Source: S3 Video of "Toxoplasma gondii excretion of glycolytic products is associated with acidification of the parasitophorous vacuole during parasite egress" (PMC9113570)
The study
Toxoplasma tachyzoites multiply inside a parasitophorous vacuole in a host cell and must leave it (egress) to infect another cell. The authors use live imaging of fluorescent reporters to measure vacuole pH and calcium around egress, and test which parasite proteins affect them.

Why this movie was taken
It is part of the work on the timing of parasite calcium signals. The parasites are RH-RatpH-RGECO: otherwise wild-type RH, with a pH reporter in the vacuole (not shown here) and the red calcium sensor RGECO in the parasite cytosol. They are not paralysed. Zaprinast, a chemical inducer of egress, is added after a short baseline, at about 25 s on the graph. Left: RGECO fluorescence of one vacuole and its surroundings, in a dark red to yellow colour scale (yellow is brightest; brighter means more calcium). Right: a graph, drawn as the movie plays, of RGECO intensity (arbitrary units) against time in seconds, with event labels. Points are 5 s apart, from 5 to 95 s; movie frames are repeated, about 19 distinct. No scale bar.

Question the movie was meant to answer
Does calcium in the parasites change after zaprinast, and if so when, relative to any egress?

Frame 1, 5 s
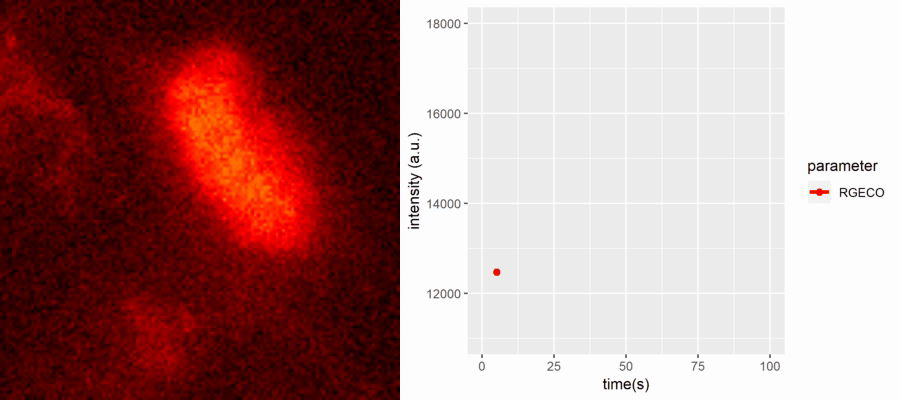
Toxoplasma tachyzoites are sitting at rest inside a parasitophorous vacuole, the membrane-bound compartment in which they divide within the host cell. RGECO in their cytosol glows moderately and fairly evenly across one compact, elongated group, and the first graph point is about 12,500 units. Neighbouring parasites merge in this blurred view, so I cannot count them. The brighter core probably reflects overlapping, thicker cytosol as much as calcium, because a single-wavelength sensor also reports how much sensor is in the light path. The faint patches nearby may be out-of-focus parasites or host background.

From other work, resting tachyzoites keep cytosolic calcium low, near 100 nM, by pumping it into stores such as the ER. Zaprinast inhibits parasite phosphodiesterases, so cGMP rises and activates protein kinase G. This promotes phosphoinositide turnover and calcium release, and calcium-dependent kinases then drive microneme secretion, including the pore-former PLP1, and actin-myosin motility. Together these break the vacuole and carry the parasites out.

Zaprinast has not yet been added, so this is the baseline. The test is whether calcium rises before the parasites leave; since they are not paralysed, both the signal and the escape should be observable.

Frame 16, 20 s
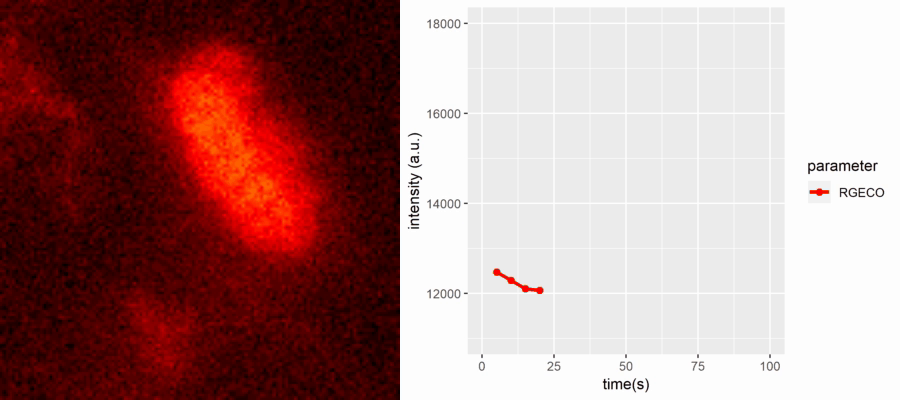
The tachyzoites stay at rest, with no calcium rise and no movement before the drug arrives. The group keeps its outline and position in the vacuole, and no parasite separates from it, so the motility and secretion machinery shows no sign of being switched on.

RGECO drifts down from about 12,500 to 12,100 units, roughly 3%, with most of the fall before 15 s and almost none by 20 s. The dimming is spread across the whole group, and the faint patches and empty surroundings dim at the same time. A loss shared with regions outside the parasites points to bleaching or a settling of the illumination rather than to a fall in parasite calcium, although a small fall on top of it cannot be excluded with a single-wavelength sensor.

The baseline therefore gives no hint of spontaneous egress signalling, and its slow drift runs opposite to the expected response. A sustained climb after zaprinast, due at about 25 s, could not be a continuation of this trend.

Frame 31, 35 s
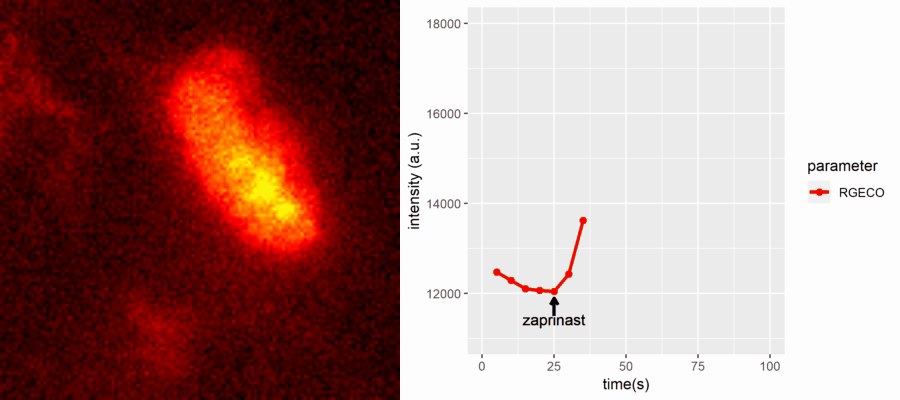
The tachyzoites have begun releasing calcium into their cytosol within 5 to 10 s of zaprinast, while still inside the vacuole. RGECO bottoms out near 12,050 units at 25 s, edges up to about 12,400 at 30 s, then jumps to about 13,600 at 35 s, some 13% above its low. This acceleration fits a short lag while cGMP builds and protein kinase G acts, followed by release from stores, perhaps amplified by calcium itself; drug mixing could also account for part of the lag.

The rise is uneven: one half of the group brightens strongly while the other gains modestly. Probably some parasites respond earlier or more strongly than their neighbours, though cell overlap could exaggerate the difference. The faint patches outside barely change, which argues against a shift in illumination.

The group keeps its outline and position, so the calcium rise precedes any visible motility or egress, and movement cannot explain the brightening.

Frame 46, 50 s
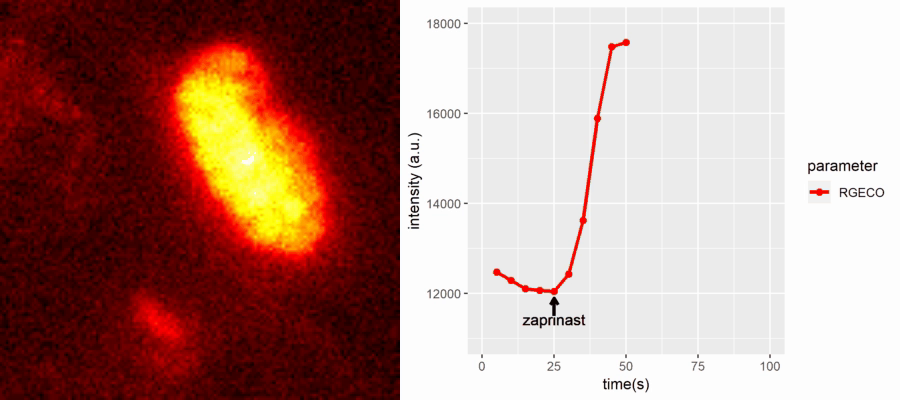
The tachyzoites push their cytosolic calcium to a plateau while still inside the vacuole. RGECO climbs from about 13,600 to 15,900 units at 40 s and 17,500 at 45 s, then barely moves to 17,600 at 50 s, some 46% above its low. Release and any entry across the plasma membrane probably now balance pumping back into stores and out of the cell, though near-saturation of RGECO could also flatten the curve.

The half of the group that lagged at 35 s catches up by 45 s, so the parasites differ more in timing than in ability to respond. One faint neighbouring patch sharpens into a slender bright body from 40 s, making it probably a separate tachyzoite responding too; the other patch, which does not brighten, is more likely background.

The group remains compact, without visible escape. Calcium has therefore nearly peaked at least 5 s before any egress; microneme secretion may be under way but is not reported here.

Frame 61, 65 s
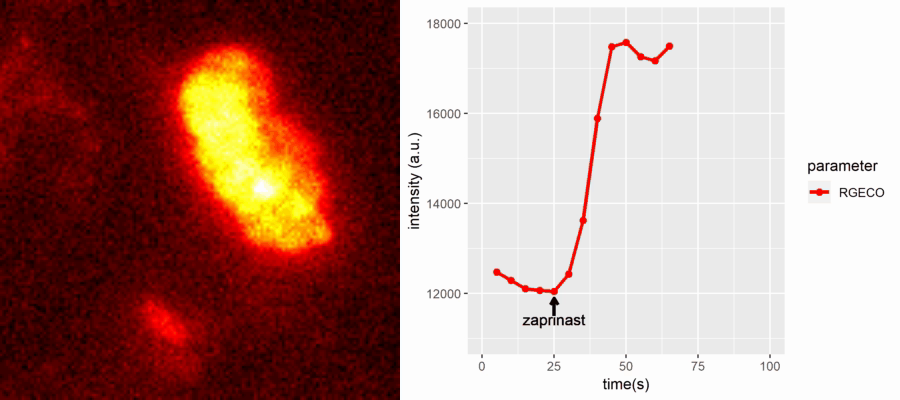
The tachyzoites hold their calcium high and now begin to move, apparently still within the vacuole. RGECO slips from about 17,600 units at 50 s to 17,200 at 60 s, then returns to about 17,500, a wobble of 2-3% on a sustained plateau. Continued cGMP signalling probably keeps release and entry matched to pumping.

The group's smooth outline stays essentially unchanged through 60 s. By 65 s a parasite, or part of one, pushes out a pointed corner at one end, and the adjoining flank becomes indented. This probably marks actin-myosin motility becoming visible about 35 s after calcium began to rise. A bright spot also appears in the moving half, probably where shifting parasites overlap. The small rebound in the average is mostly in the quieter half, so the stacking does not explain it; a slight focus change or a small calcium change could, and it need not mean a second release.

No parasite has separated from the group, and this signal cannot show whether PLP1 has already permeabilised the vacuole membrane. The order so far is calcium rise, plateau, then movement.

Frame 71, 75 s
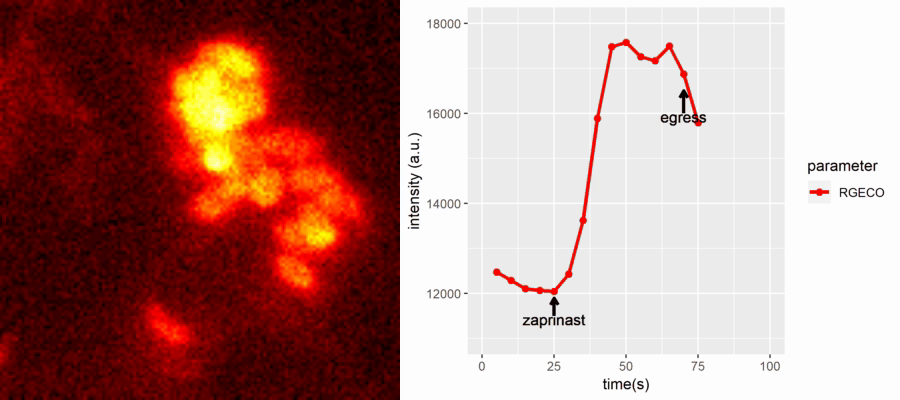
The tachyzoites break out of the vacuole, one end first, with calcium still high. At 70 s, where the graph marks egress, the end that pushed out a corner at 65 s loosens into lobes. By 75 s it has spread into several distinct oval bodies, probably single parasites, some beyond the old outline, while the opposite end stays compact and bright. Probably the vacuole membrane, weakened by secreted PLP1, gave way locally and gliding parasites pushed through, though the membrane itself is not visible. The neighbouring slender tachyzoite stays put, so high calcium has not yet made it move away.

RGECO falls from about 17,500 to 16,900 and then 15,800 units, still some 31% above its low. The fall reports exit more than calcium: the average follows the light within the vacuole's original footprint, which parasites are now leaving, whereas light summed over the whole field drops by only about 2% from 65 to 75 s. The parasites have therefore probably cleared little calcium so far. Egress thus comes about 45 s after zaprinast and 25 s after calcium reached its plateau.

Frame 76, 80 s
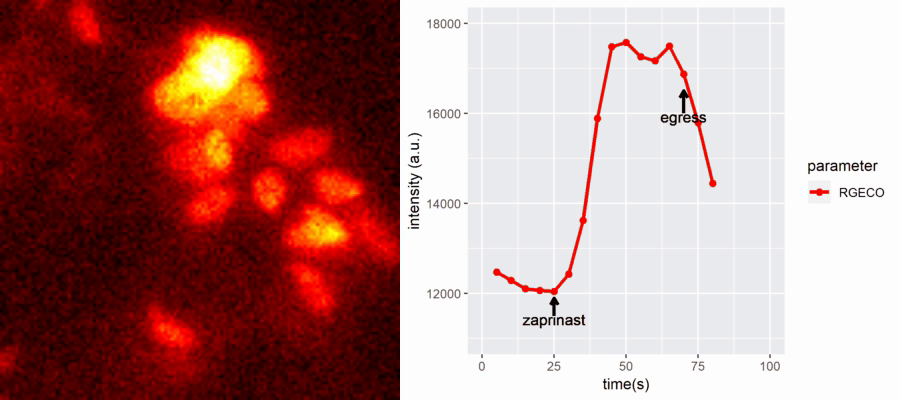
The tachyzoites disperse as individual cells, so egress that began at one end now involves much of the group. Around six or seven oval or tapered bodies are separated by dark gaps where they were touching 5 s ago, and one is nearing the edge of the field. Their spreading in several directions suggests active gliding rather than one push from a bursting vacuole. The opposite end is still a tight, bright cluster, so exit is staggered. A parasite newly visible beyond that end, at the edge of the field, may have left from there, or come from another vacuole.

RGECO falls faster, from about 15,800 to 14,400 units, still about 20% above its low. Parasites leaving the vacuole's original footprint explain most of this: only about two thirds of the parasite signal still lies inside it, against more than nine tenths at 65 s, while light across the whole field drops by only about 3% in these 5 s. The stationary slender neighbour has not dimmed either, and the brightest dispersed body, large enough to be two overlapping parasites, stays bright. The falling average is therefore weak evidence that each parasite is clearing its calcium, though some may be.

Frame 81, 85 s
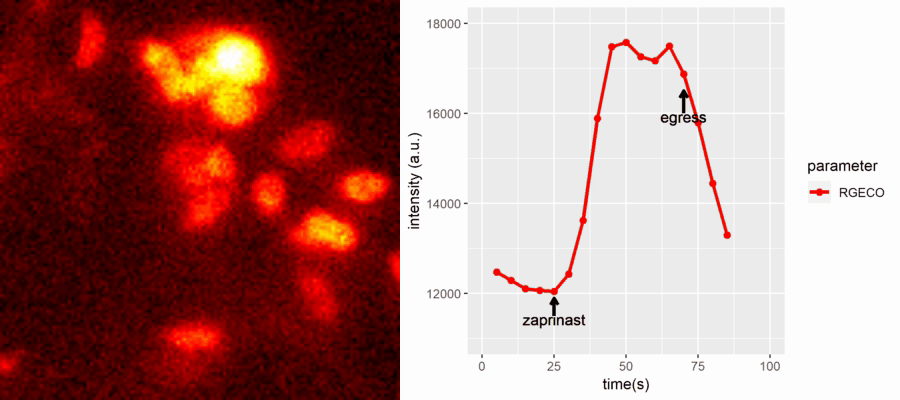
The tachyzoites keep leaving, and the end that had stayed compact is now loosening too. One parasite there projects outward as a tapered lobe, another bulges on the opposite side, and a gap now separates this cluster from those that left earlier. Among the dispersed cells, one glides about half a body length outward and another has almost left the field, while several barely shift, so motility is uneven.

The slender neighbour, stationary until now, turns by about 30 degrees and shifts about half its length, suggesting it too has become motile. The parasite beyond the compact end moves further into view and toward the cluster, so it probably came from another vacuole.

RGECO falls from about 14,400 to 13,300 units, some 10% above its low, as the share of parasite signal inside the original footprint drops to a little over half. Two dispersed parasites dim and blur, probably by leaving focus, while others and the remaining cluster stay bright. Calcium therefore probably remains raised in many cells, and the average mostly tracks parasites leaving the footprint, though clearance in some is possible.

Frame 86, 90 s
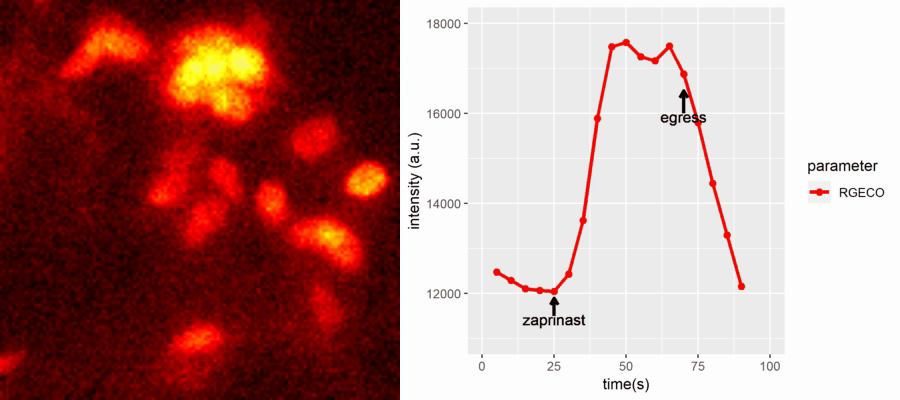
The tachyzoites continue to disperse, and egress now draws on the end that stayed compact longest. The tapered lobe seen at 85 s is gone from that cluster, and a bent, bright body, longer than its neighbours, lies just beyond it. Probably the lobe's parasite glided out about one body length and now touches the parasite already there, though a single flexed cell is possible. The cells remaining in the cluster rearrange into several lobes, and its brightest spot fades as they overlap less.

Farther out, a blurred clump resolves into three parasites and one cell has left the field. The brightest dispersed body stretches into a crescent about twice the area of any single parasite and brightest at its middle, so it is probably two overlapping parasites sliding apart rather than one curved cell. Others barely shift.

RGECO falls from about 13,300 to 12,150 units, almost its pre-zaprinast low. That match does not mean resting calcium: only about half of the parasite signal now lies within the vacuole's original footprint, and light across the whole field remains well above its pre-drug level. The cluster and several single cells stay bright, one of them brighter than before. Some dimmer cells may be clearing calcium, or simply leaving focus.

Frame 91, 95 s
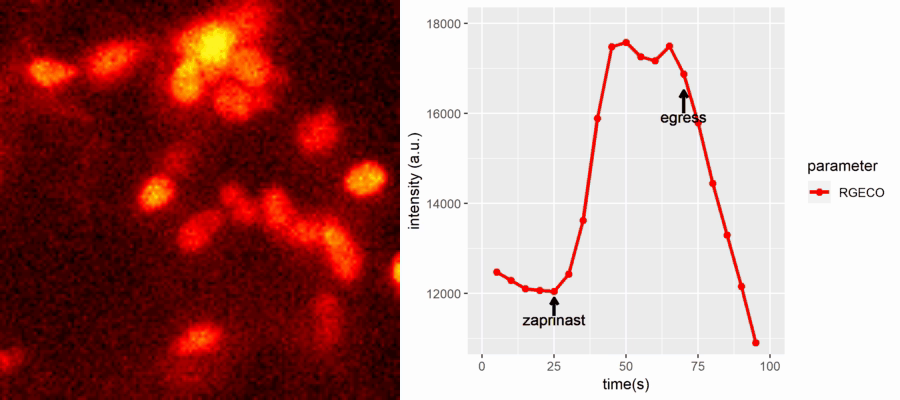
The tachyzoites finish the movie scattered, with the last compact cluster breaking into single cells. At least four rounded lobes, probably individual parasites, now stand out there. The bent body beyond it has separated into two parasites, one tapered and farther out, which supports the two-cell reading. The bright crescent likewise pulls apart into a straight, slender parasite and a dimmer one beside it, as expected of two overlapping cells. Another bright parasite appears at the edge of the field, perhaps the one that left or a cell from elsewhere, while several barely shift.

RGECO falls from about 12,150 to 10,900 units, roughly 10% below its pre-zaprinast low, yet many parasites stay bright and one previously blurred cell sharpens and brightens, probably by entering focus. Less than four tenths of the parasite signal now lies inside the original footprint, while light across the whole field is down by only about a sixth since 65 s and still well above baseline. The average therefore falls mainly because parasites have left the measured area; the smaller whole-field loss could be cells leaving the field, bleaching, or calcium clearance in some cells.

In this vacuole, calcium rises within 5–10 s of zaprinast, plateaus by about 45 s and precedes egress at 70 s. That order fits calcium-driven secretion and motility, but does not by itself prove that calcium causes exit.

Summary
Toxoplasma tachyzoites leave their host cell by converting a chemical cue into calcium release. From other work, zaprinast raises parasite cGMP and activates protein kinase G (PMC4850295), and the resulting calcium rise drives micronemal secretion and actin-myosin gliding. Here the parasites rested in a compact group until zaprinast at 25 s, with RGECO drifting from about 12,500 to 12,050 units, probably through bleaching or settling illumination because the surroundings dimmed too. Calcium began rising by 30 s, unmistakably by 35 s (13,600) and unevenly across the group, then reached a plateau near 17,500 at 45-65 s. The parasites held their shape and place until 65 s, when one end pushed outward. Egress was marked at 70 s; by 75 s that end had spread into separate cells, and the opposite end loosened from 85 s. By 95 s the parasites were scattered, and mean RGECO had fallen to 10,900 although many cells stayed bright. Most of that fall reflects parasites leaving the measured area: less than four tenths of their signal was still inside the vacuole's original footprint, while whole-field light fell only about a sixth from 65 to 95 s.

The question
Yes: parasite calcium rises after zaprinast and before egress. The movie answers this clearly for this vacuole. The 30 and 35 s frames show RGECO climbing 5-10 s after the drug in a group that has not moved, so movement cannot explain it. The 45-65 s plateau precedes the egress marked at 70 s and obvious at 75 s, about 40-45 s after calcium began to rise. What happens to calcium after egress is answered only partly: the falling graph is not evidence of return to rest, but whole-field light cannot separate modest clearance from bleaching, focus and cells crossing the field edge. With one vacuole, no vehicle control and no calcium block, the order does not prove zaprinast specificity or causation.

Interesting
First, the end that brightened earlier, from 30-35 s, is also the end that dispersed first at 75 s. Early responders might open the exit locally. I have low confidence: this is one vacuole with overlapping cells. Tracking single parasites in 3D across many vacuoles, with a calcium-independent reference fluorophore, would test it.

Second, calcium stays near its maximum for 20-25 s before egress. Secretion, membrane permeabilisation or motility may be the slow step. In the companion pH recording of this same vacuole, pH falls from about 8.2 at 35-45 s to 7.8 at egress, mostly after calcium has reached its plateau, so a vacuolar change develops during the wait. Acid is known to promote microneme secretion and PLP1 activity, but at much lower pH (PMC4223073), so the link is a guess. I am confident of the delay, not its cause. Imaging calcium with a permeabilisation reporter, in PLP1-deficient and motility-blocked parasites, would separate these steps.

Third, a separate slender neighbour brightens from 40 s but shifts only around 85 s, a delay slightly longer than the main group's. High calcium may be insufficient for immediate movement, or its surroundings may hold it. I am moderately sure of the delay, though focus changes confound its brightening. Comparing lags in extracellular and intravacuolar parasites, with the host membrane labelled, would help.

